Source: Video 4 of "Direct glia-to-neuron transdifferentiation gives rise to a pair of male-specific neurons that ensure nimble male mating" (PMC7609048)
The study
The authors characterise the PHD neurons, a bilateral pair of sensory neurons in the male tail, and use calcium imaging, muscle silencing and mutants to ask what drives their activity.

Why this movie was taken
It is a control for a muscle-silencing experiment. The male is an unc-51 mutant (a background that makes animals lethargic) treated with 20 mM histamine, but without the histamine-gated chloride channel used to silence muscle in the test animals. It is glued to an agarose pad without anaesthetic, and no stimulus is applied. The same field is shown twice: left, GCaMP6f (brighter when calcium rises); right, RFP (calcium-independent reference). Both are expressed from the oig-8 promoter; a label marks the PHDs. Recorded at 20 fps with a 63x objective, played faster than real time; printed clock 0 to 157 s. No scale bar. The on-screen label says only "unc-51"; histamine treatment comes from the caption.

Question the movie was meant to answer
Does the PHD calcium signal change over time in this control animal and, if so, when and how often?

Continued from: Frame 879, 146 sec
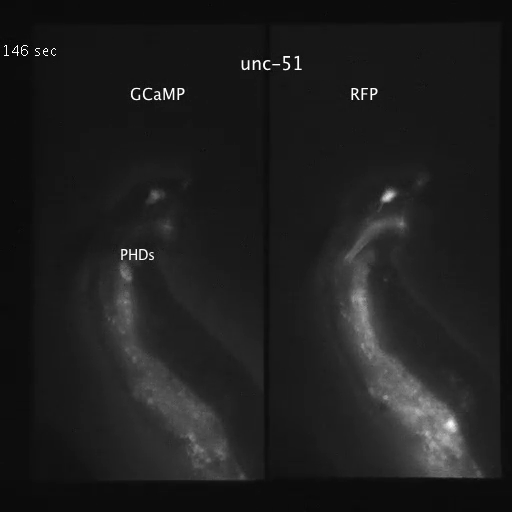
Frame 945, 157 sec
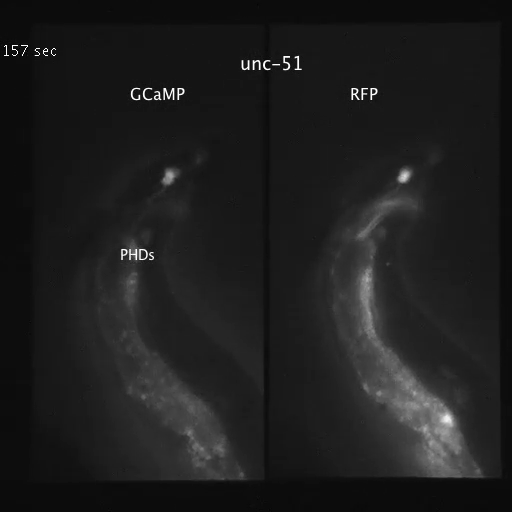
PHD calcium doubles as the tail makes an abrupt move toward its tip. The tail drifts tailward slightly from about 152 s, with a small PHD increase at 154 s, and then shifts fast from 155 s. By 157 s the soma, distal swelling, curved band and posterior tube have moved together while the forward tube moves much less, so the body in between has extended or unbent. In RFP the tube narrows again along the inside of the bend as a dimmer part spreads beside it, so the tail has also rolled. Muscle contraction or relaxation could do this, as could elastic recoil.

Soma GCaMP strengthens within about 1.5 s, the distal swelling and the process toward the body brighten with it, and soma RFP rises by less than a tenth, so this is a convincing PHD rise, matched by those at 93 and 120 s. Tailward movements near 32, 47 and 120 s brought similar pulses, and contractions toward the body near 27 and 93 s brought others, so a mechanical trigger is favoured without a single preferred direction. The swing at 78 s shows the link is not fixed. The movie ends before showing how long this pulse lasts.

Posterior tube GCaMP dims, so the possible gut rise at 146 s did not develop.

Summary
The PHDs are sensory neurons in the male tail. If tail muscle drives them, deformation should let calcium in, directly or through other neurons. Their GCaMP starts saturated, falls from about 14 s to a low near 40 s, and is lowest from 60 to 92 s, while soma RFP fades much less. Brief pulses ride on this: a two-step rise at 24 to 27 s, a small one at 32 s, a stepwise one from 42 s peaking at 47 s, and near-doublings at 93–95, 118–120 and 155–157 s. RFP does not match them, and the distal swelling brightens with the soma. Most coincide with tail movement, toward the body (27 and 93 s) or toward the tail tip (32, 47, 120 and 157 s). Movements near 14–18 and 78 s bring none, so movement alone does not guarantee a response.

The broad tube, probably intestine, has its own calcium cycle: full spikes peaking near 28 and 93 s, each with a bodyward contraction lasting about 3 s, and several weaker, mostly posterior-led rises between 54 and 90 s without such a contraction. Gut cells probably release stored calcium and pump it back.

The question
Yes. PHD calcium changes over time, in about six separable episodes in 157 s, with onsets near 24, 32, 42, 93, 118 and 154 s. Intervals are irregular, with a silence from about 50 to 93 s. Pulses raise GCaMP by 40% to about twofold and, where the decay is seen, fade over a few seconds. The 32 s pulse is the least certain and the last is cut off. Two muscle-silenced males from the same study show smooth decline; the only small rise coincides with sharpening focus. An untreated wild-type male fires larger, longer pulses. PHD activity therefore persists under histamine without the channel, as the control requires, though weaker than in that wild type. One or two animals per condition cannot prove that muscle is the cause.

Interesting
1. PHD pulses came with both full gut spikes and their contractions, but not with the weaker gut rises. The PHDs may sense the posterior contraction of the defecation cycle. Fairly sure of the timing, less of the cause: the 27 s pulse peaked just before most of the shortening, so a shared neural or gut signal could act. Test with mutants whose gut spikes do not contract muscle (proton-release or proton-receptor mutants such as pbo-4), and gut-specific GCaMP.

2. Pulses come with movement in either direction and fade while the tail stays displaced. The PHDs may be rapidly adapting sensors of deformation rather than of posture. Moderate confidence. Test with controlled bending at different speeds, volumetric GCaMP/RFP ratios and mutants blocking synaptic transmission.

3. The slow early fall probably does not report muscle-driven activity alone, because the muscle-silenced males show a similar decline. Bleaching, or adaptation to mounting or excitation light, could add to it; bleaching cannot explain the later doublings. Test with a longer rest after gluing, dark intervals between recordings, and lite-1 mutants, which lack a light receptor.

